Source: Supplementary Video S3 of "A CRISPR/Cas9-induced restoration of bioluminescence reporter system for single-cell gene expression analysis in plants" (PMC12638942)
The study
The authors build a luciferase reporter for single plant cells. A luciferase gene made inactive by a 26-bp insertion at codon 40 (LUC40Ins26bp, CaMV35S promoter) sits in the Arabidopsis genome. Gold particles carrying sgRNA and Cas9 plasmids are shot into leaf cells to cut the insertion; error-prone repair could change the reading frame.

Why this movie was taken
It is a close-up comparison of two treatments. Left: detached leaves of transgenic line LUC40Ins26bp #28-3 bombarded with CRISPR/Cas9 constructs. Right: wild-type Col-0 leaves bombarded with intact CaMV35S::LUC+. Leaves float on luciferin medium in constant darkness. Bright-field images come first, with yellow arrows marking the leaves of interest; then grey-scale bioluminescence, where brightness reports luciferase light. Images are hourly; the printed number is hours after bombardment. Exposure 150 s (left), 60 s (right); display range 1920–2500 (left), 1920–15000 (right), so brightness is not directly comparable. The legend gives bars of 10 mm, but leaf areas in the paper suggest less.

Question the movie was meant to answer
Does light appear in each treatment and, if so, when, in how many places, and how does it change over time?

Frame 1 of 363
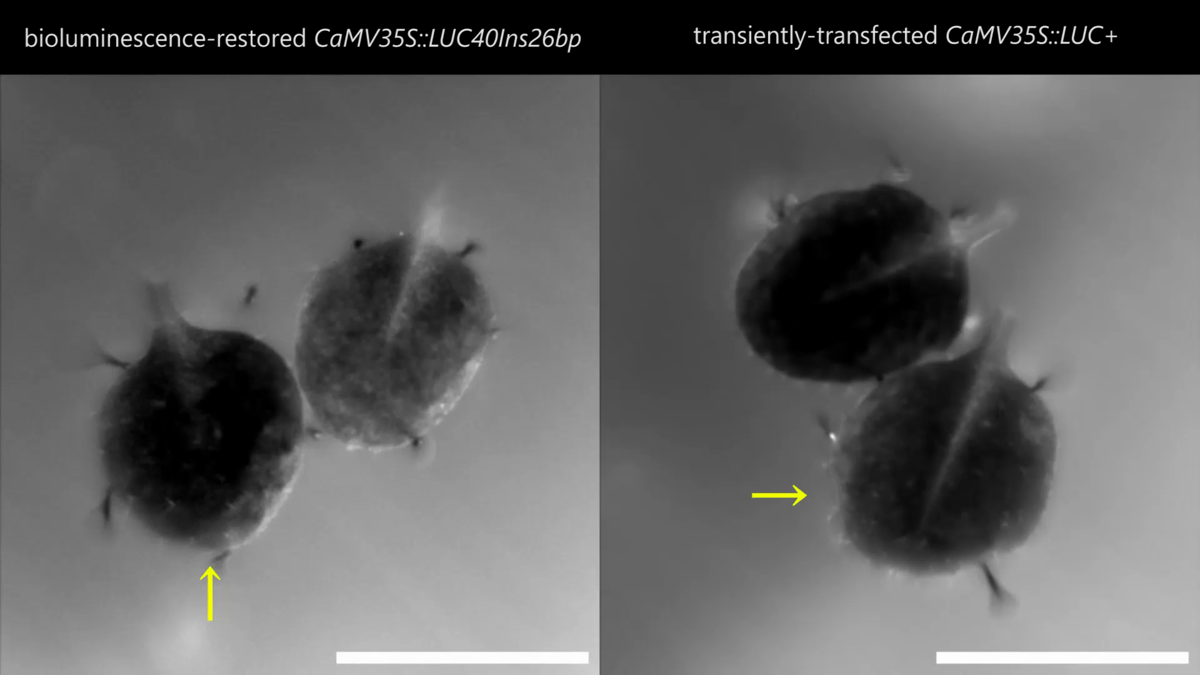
Four detached Arabidopsis leaves float on luciferin medium, each a rounded blade with a petiole stub, and a midrib clear in most. The blades' living epidermal and mesophyll cells are the test units, but only the scattered few whose nuclei receive DNA from a gold particle should respond. In wild-type cells (right), the delivered CaMV35S::LUC+ plasmid needs only transcription and translation. In #28-3 cells (left), the plasmids must first produce Cas9 and sgRNA, which then cut the chromosomal insertion. Because 26 bp shifts the reading frame, end joining would restore it only with a suitable net indel, such as +1 or −2, and no remaining stop codon. Light is therefore likely to be rarer and later on the left, and dimmer if a few chromosomal copies compete with many plasmids. A repaired gene is heritable within its cell, whereas plasmid expression often fades. Luciferase also needs luciferin, oxygen and ATP, so its light reports metabolism as well as gene expression.

For now the leaves look structurally intact, with blades dark against the transmitted light, probably largely from chlorophyll, although one left leaf is paler. This bright-field view shows neither particle hits nor luciferase activity, so it cannot tell which cells were transfected or edited.

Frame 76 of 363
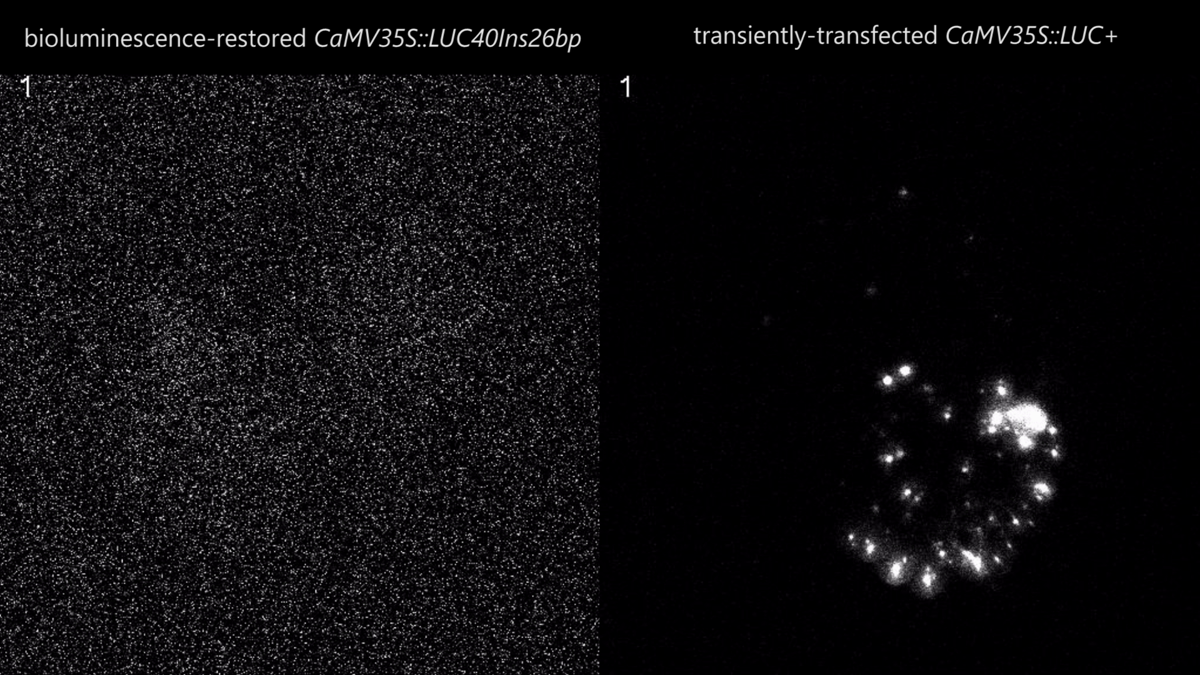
By 1 h on the printed clock, many wild-type cells have already transcribed and translated the delivered LUC+ plasmid. The arrowed leaf carries a few dozen discrete luminous spots, while its neighbour has only a few faint ones. Intact template explains the speed, since no chromosomal repair is needed. Spots differ greatly in brightness, probably because cells received different plasmid doses and are at different stages of expression. They crowd along the distal margin and in one patch near the opposite, petiole-side margin, so particle delivery was probably uneven. That patch overlaps a paler area in bright field, possibly tissue hit more heavily. Merged spots and halos there, from saturation and light scattering in the leaf, prevent counting single cells.

In #28-3, no cell stands out above noise, although display there is far more sensitive. Cas9 must still accumulate, cut and await a suitable repair. A barely perceptible haze fills both blades evenly, which does not suggest scattered edited cells. Delayed chlorophyll fluorescence is an unlikely source, since in Arabidopsis leaves it subsided within 5–10 min of darkness [PMC535552]; the faint light that oxidative metabolism makes in any leaf [PMC9312247] is more probable.

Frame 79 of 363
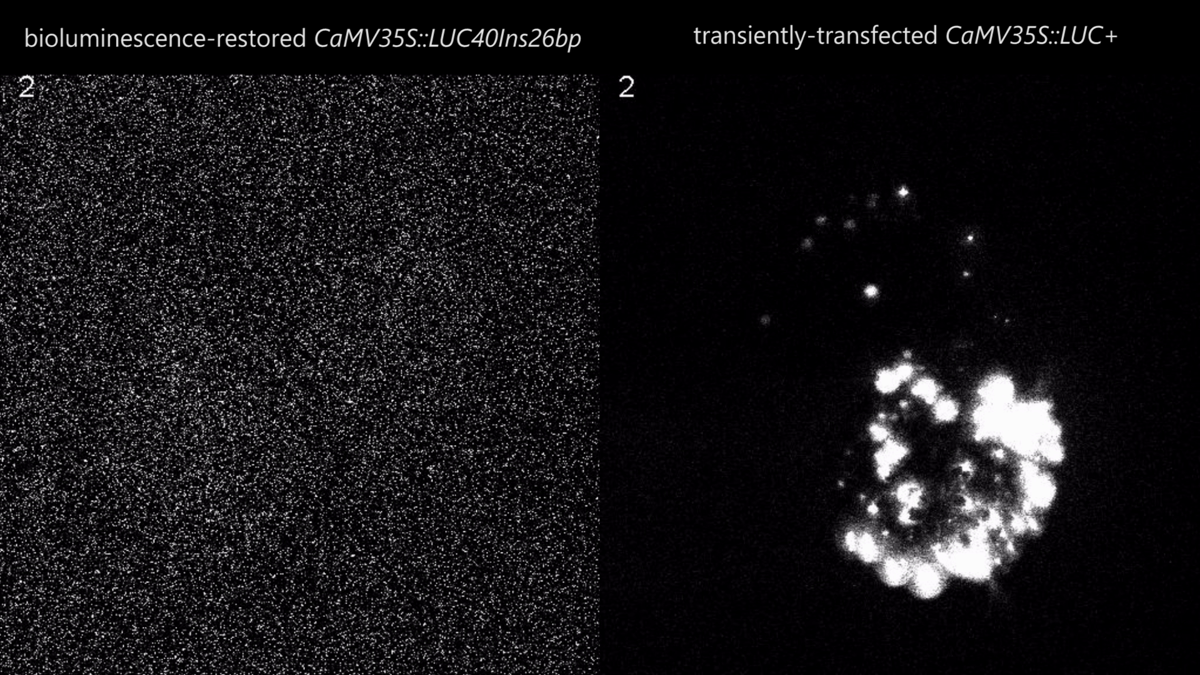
Luciferase activity is rising steeply in the transfected wild-type cells between 1 and 2 h, as transcripts made from the delivered plasmids are translated and enzyme accumulates faster than it is lost. Most spots already lit in the arrowed leaf brighten in place, many to display saturation, and further spots appear between them. The neighbouring leaf follows more weakly: three of its faint cells brighten clearly, one barely changes, and several new ones emerge. Cells are thus starting at different times or rising at different rates, probably reflecting plasmid dose and how quickly DNA reaches the nucleus. Continuing luciferin uptake could add to the increase.

The broad patches need not mean that luciferase is spreading between cells; stronger light scattering through leaf tissue, clipped by the display, would enlarge and merge the halos.

The #28-3 leaves still show no cell-sized source above noise, so restored luciferase remains undetected, although cutting or repair may already have begun.

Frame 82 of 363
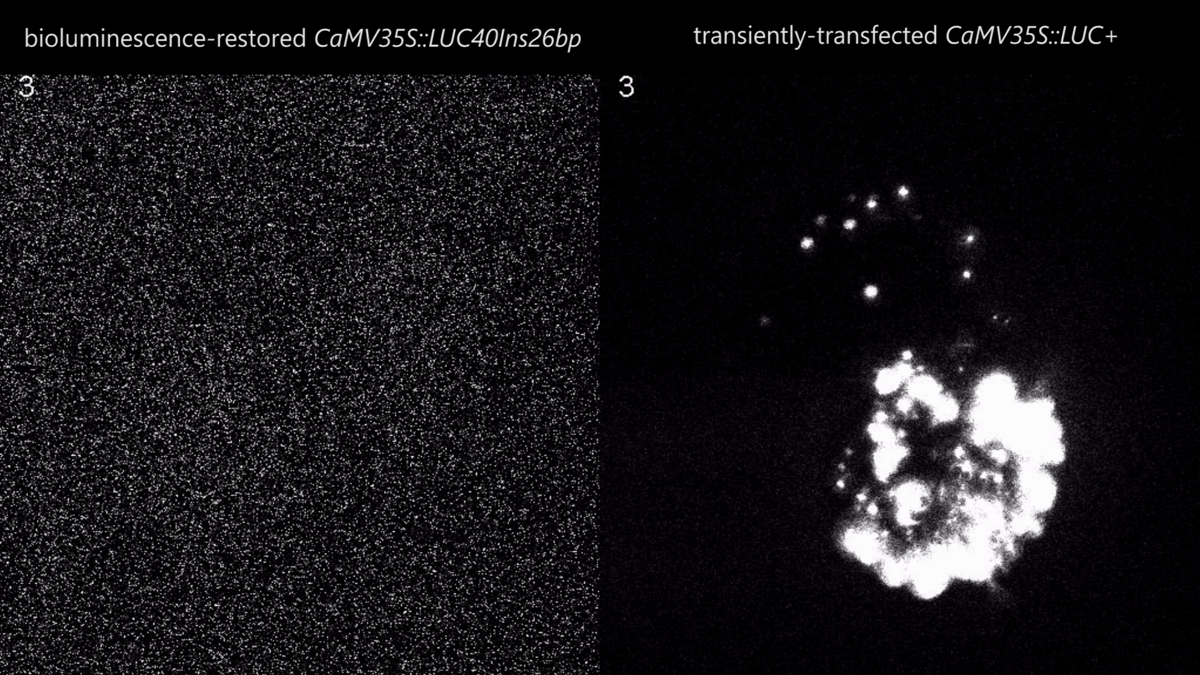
The wild-type cells are still gaining luciferase activity between 2 and 3 h, and the slower starters now contribute visibly. In the neighbouring leaf, three cells that were faint at 2 h become clearly luminous and a fourth small source strengthens, while one nearby cell and another near the edge stay dim. The two brightest cells change little, but display clipping could hide a further rise. This staggered rise points to differences within individual cells, probably in plasmid dose or the timing of nuclear DNA entry, because improved luciferin supply alone should lift neighbours more evenly.

In the arrowed leaf, signals along the distal margin fuse into a nearly continuous band, and a few weak sources emerge or strengthen beside one lateral margin. Growing, overlapping halos explain the fusion without luciferase moving between cells.

In #28-3, no localized source rises above noise. Restored enzyme remains undetected at 3 h, which does not exclude Cas9 production, cutting, or repairs that leave the gene out of frame.

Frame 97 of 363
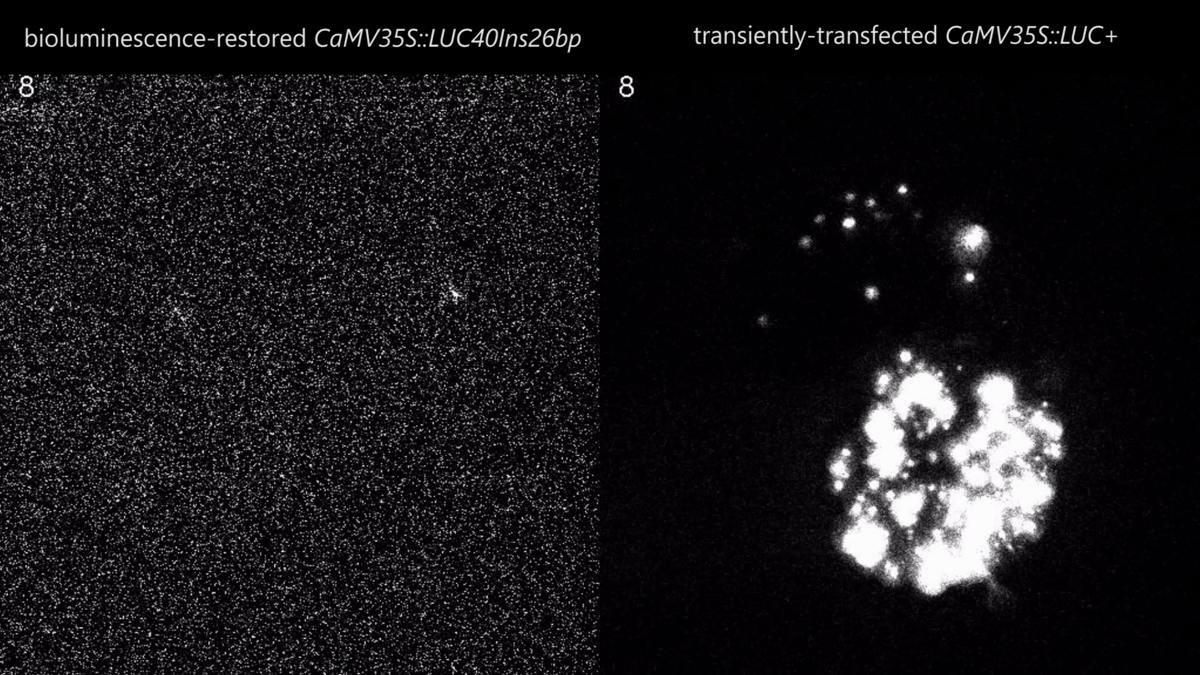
The transfected wild-type cells no longer rise together: between 3 and 8 h some lose luciferase light while others gain it. In the arrowed leaf, the fused distal band and a large marginal patch recede into separate sources as smaller cells emerge or strengthen in the blade interior. In the neighbouring leaf, several early cells dim, but a source at the petiole end of the blade, nearly steady from about 4 to 6 h, surges by 8 h. It first becomes elongated at 6–7 h, so an adjacent cell has probably joined it, and its wide halo suggests strong scattered light. Opposite trends in one leaf argue against a shared luciferin or oxygen limit. Early decline probably reflects plasmid loss or silencing, luciferase inactivation during catalysis, or injury in heavily hit cells; late rise suggests delayed nuclear DNA entry or recovery.

In #28-3, the first candidate restored cells appear: one compact source on the paler leaf at 8 h, and a weaker one on the arrowed leaf's petiole base hinted at from 6 h. If they persist, Cas9 production, cutting, in-frame repair and luciferase synthesis took under 8 h.

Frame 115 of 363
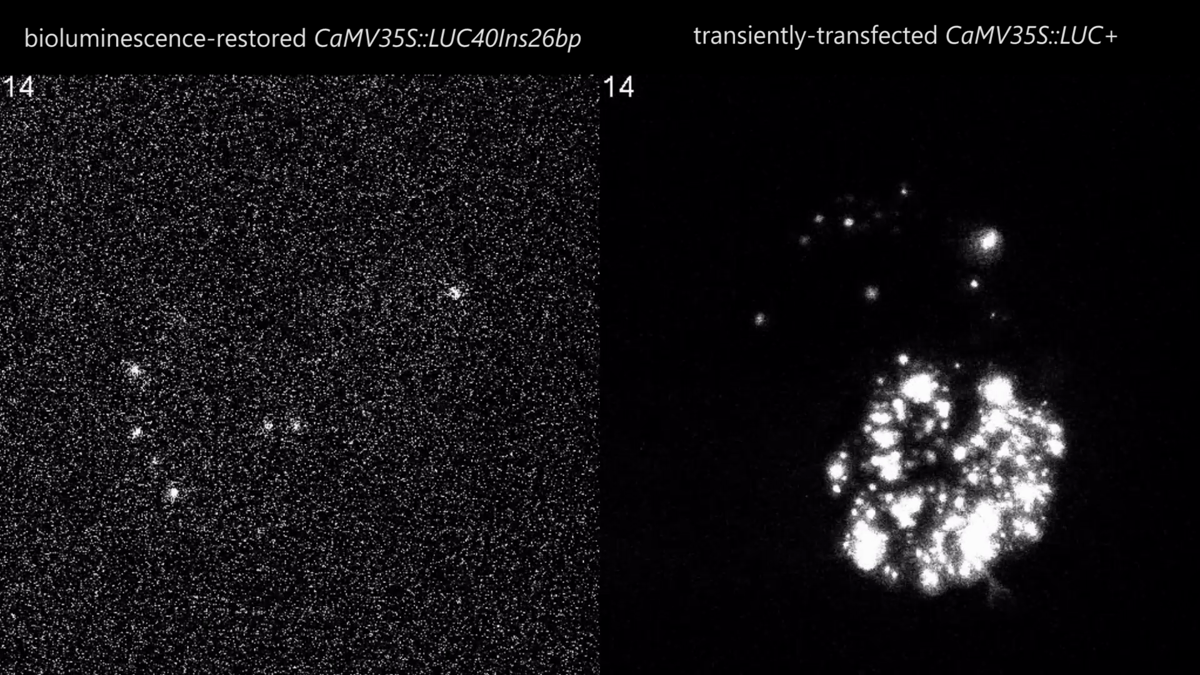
Restored luciferase is now showing up in more #28-3 cells, one at a time: from one clear source at 8 h to about seven at 14 h. At least two lit by 11 h and persist, while others emerge only at 13–14 h. This spread probably reflects chance in Cas9 build-up, cutting and frame-restoring repair, since cuts repaired accurately can be cut again. The first candidate dips close to noise at 10–11 h but is clear from 12 h, supporting restoration. The weaker 6 h candidate is sharpest at 9 h, as a short line on the petiole base, then sinks close to noise; its shape suits a long petiole cell, but its status is doubtful. Another source, near the paler leaf's midrib, is clear at 11–13 h but not at 14 h. Three successive hours make noise unlikely; if edited, it would keep its repaired gene, so reduced expression or injury is likelier.

The transfected wild-type leaf is mostly losing light, as merged areas recede steadily into separate sources. Its neighbour also dims overall, yet one edge cell strengthens. At its petiole end the earlier source fades while the one beside it rises to saturation by about 11–13 h. Two faint points on the arrowed leaf's petiole, lit at 2–4 h and then lost, return around 11 h. Plasmid expression has probably passed its peak in most cells, with enzyme loss exceeding new synthesis.

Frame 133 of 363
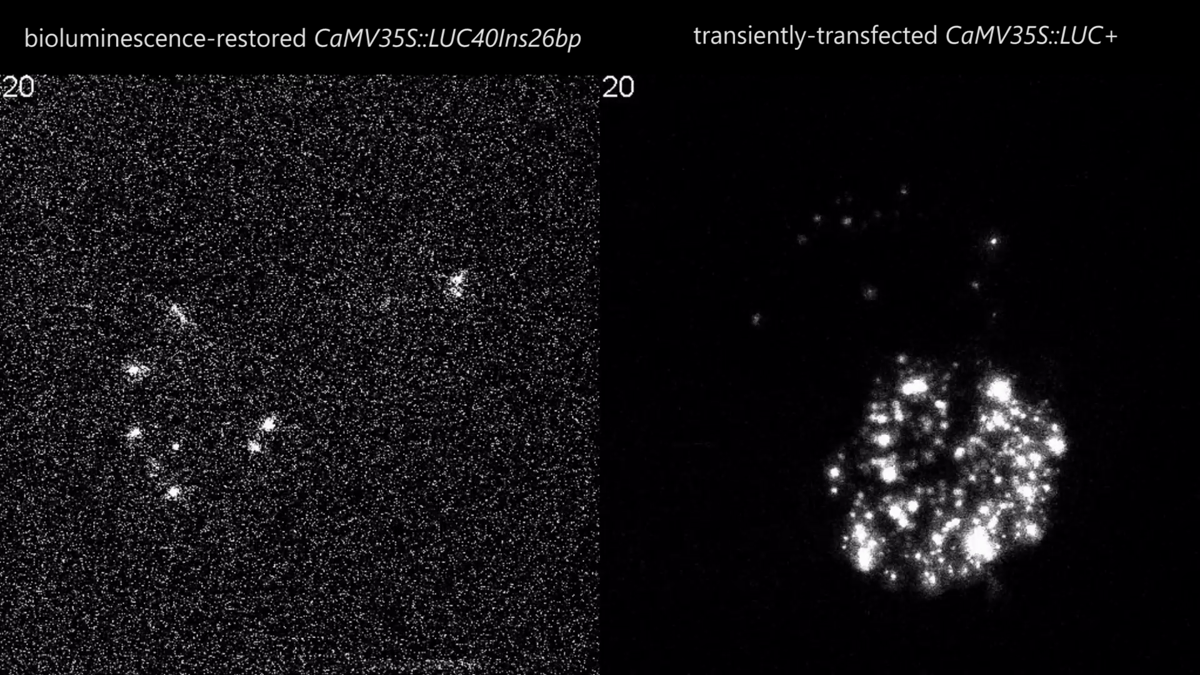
More #28-3 cells now make functional luciferase, while most plasmid-transfected wild-type cells lose it. On the left, six of the seven cells lit at 14 h remain lit at 20 h, and most have brightened or held steady. New sources join from about 15 to 17 h: one beside an established central cell and one inside the left cluster. The line-shaped source on the petiole base also returns and strengthens, in the same place and orientation as the doubtful candidate of 6–9 h, so that early light was probably real restoration in a long petiole cell or a short row of cells. The source farthest from the cluster becomes double from about 16 h, and a second point lights beside the upper left source at 19–20 h, probably as neighbours also switch on. Sustained light fits a restored chromosomal gene driving continued synthesis, though persistence alone does not prove editing. The outermost central source, at the leaf margin, sinks close to noise by 19–20 h; injury or reduced expression could hide a heritable repair.

On the right, shrinking halos separate the arrowed leaf's fused patches into smaller sources, and the neighbour's brightest source dims to a small point. The decline is gradual and widespread, consistent with falling plasmid expression and enzyme turnover, although dwindling luciferin or ATP could contribute.

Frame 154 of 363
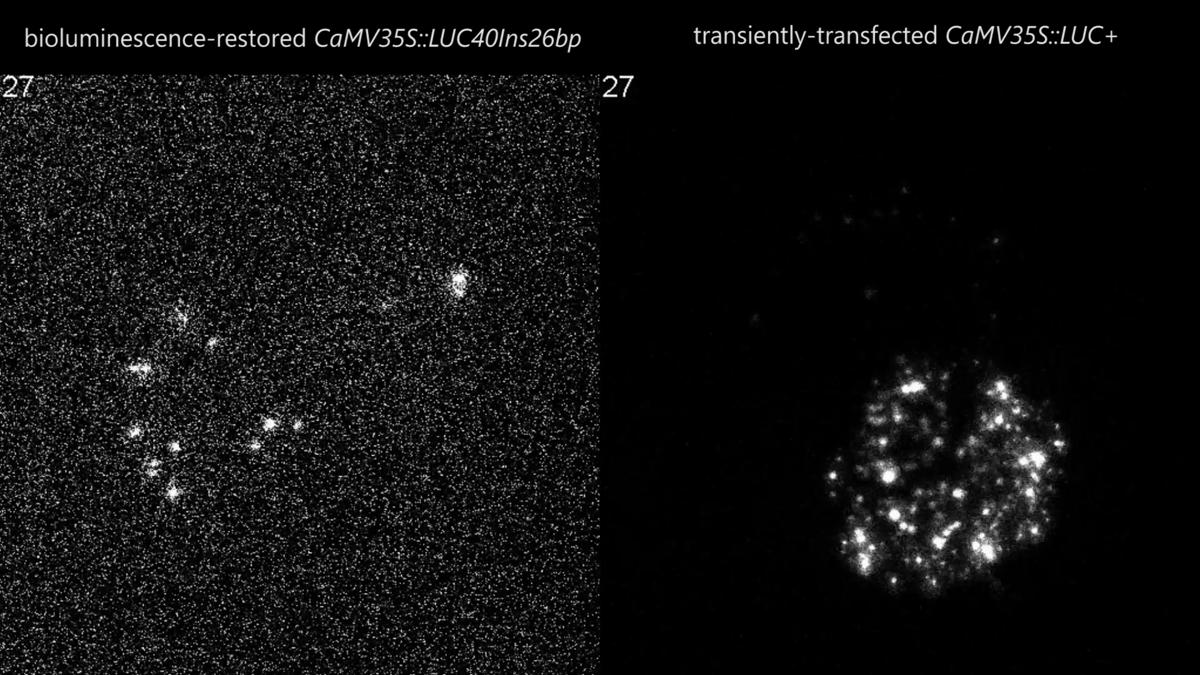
Functional luciferase keeps appearing in #28-3 cells, and some cells that had gone dark relight, so restoration is still becoming detectable a day after bombardment. One new source near the blade base, beside the petiole line, is hinted at around 22–23 h and clear by 26 h. The outermost central source, nearly lost at 19–20 h, is back by 22 h and persists. The source near the paler leaf's midrib, lit at 11–13 h and then gone, also returns faintly from about 20 h. Such returns favour a dip in expression, ATP or luciferin over cell death or a passing artefact. A weak source in the lower cluster strengthens gradually into a small double spot, and the distant double brightens and partly fuses. Late newcomers may have been cut or repaired later, or may have needed longer to accumulate detectable enzyme. Restored light is not uniformly stable: the inner member of the central group weakens, and the petiole line is a little weaker by 27 h.

The wild-type cells keep dimming, the neighbouring leaf almost to background. In the arrowed leaf the large distal patch shrinks markedly, while several interior cells stay bright, so the loss differs between cells. Such differences favour cell-specific plasmid decline over luciferin depletion alone.

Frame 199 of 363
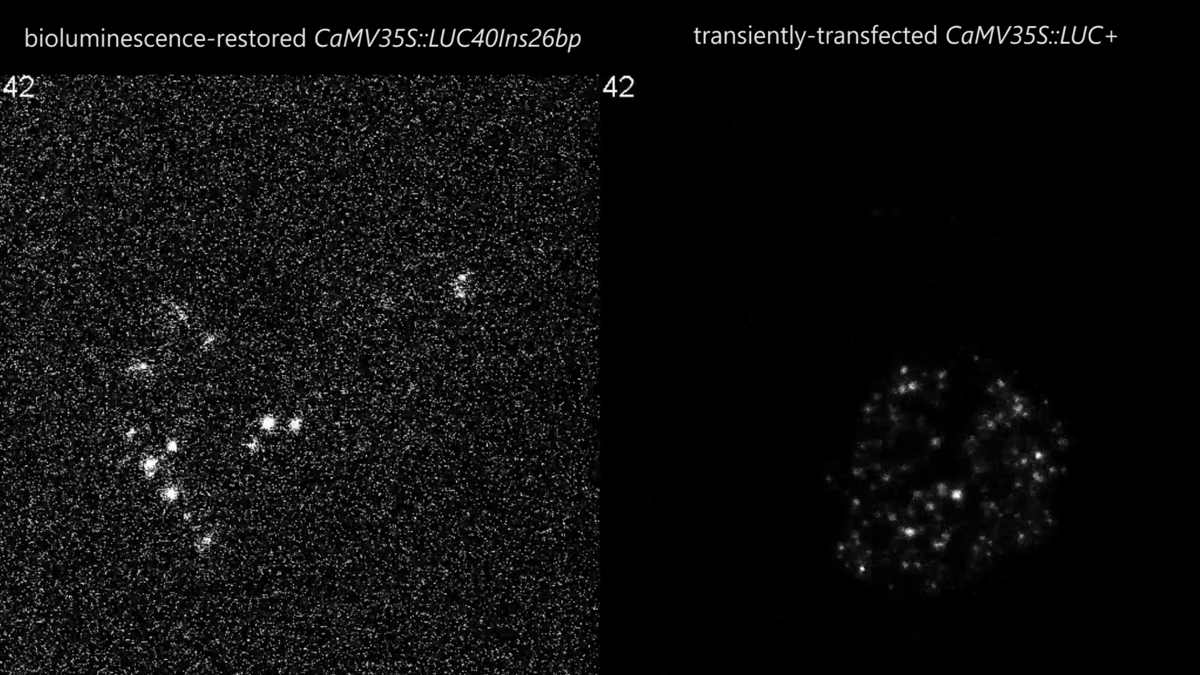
Functional luciferase is being sustained in part of the edited population while plasmid-derived activity collapses. In #28-3, one member of the lower double source strengthens strongly, and both outer central sources are brighter, while the inner source beside them fades. A new source further down the cluster appears at 29 h and persists, and a fainter one just above it emerges around 38–41 h, so detectable restoration extends well beyond the first day, whether through late repair or slow enzyme build-up. The source near the paler leaf's midrib strengthens at 33–34 h, then fluctuates and is weak at 42 h. Other cells weaken: one member of the upper left pair sinks close to noise at 36–37 h while its partner holds steady, the petiole line fades after about 34 h, and the distant double dims and separates again into two spots, supporting two adjacent expressing cells. A repaired gene therefore does not guarantee stable light.

Most wild-type cells lose light steadily, steeply until about 37 h, and the neighbouring leaf is nearly dark. Two formerly bright cells in the arrowed leaf largely fade by 42 h, yet a central cell that had dimmed by 37–39 h brightens again, as does a nearby one. Luciferin exhaustion alone cannot explain this; plasmid loss, silencing and each cell's physiology probably contribute.

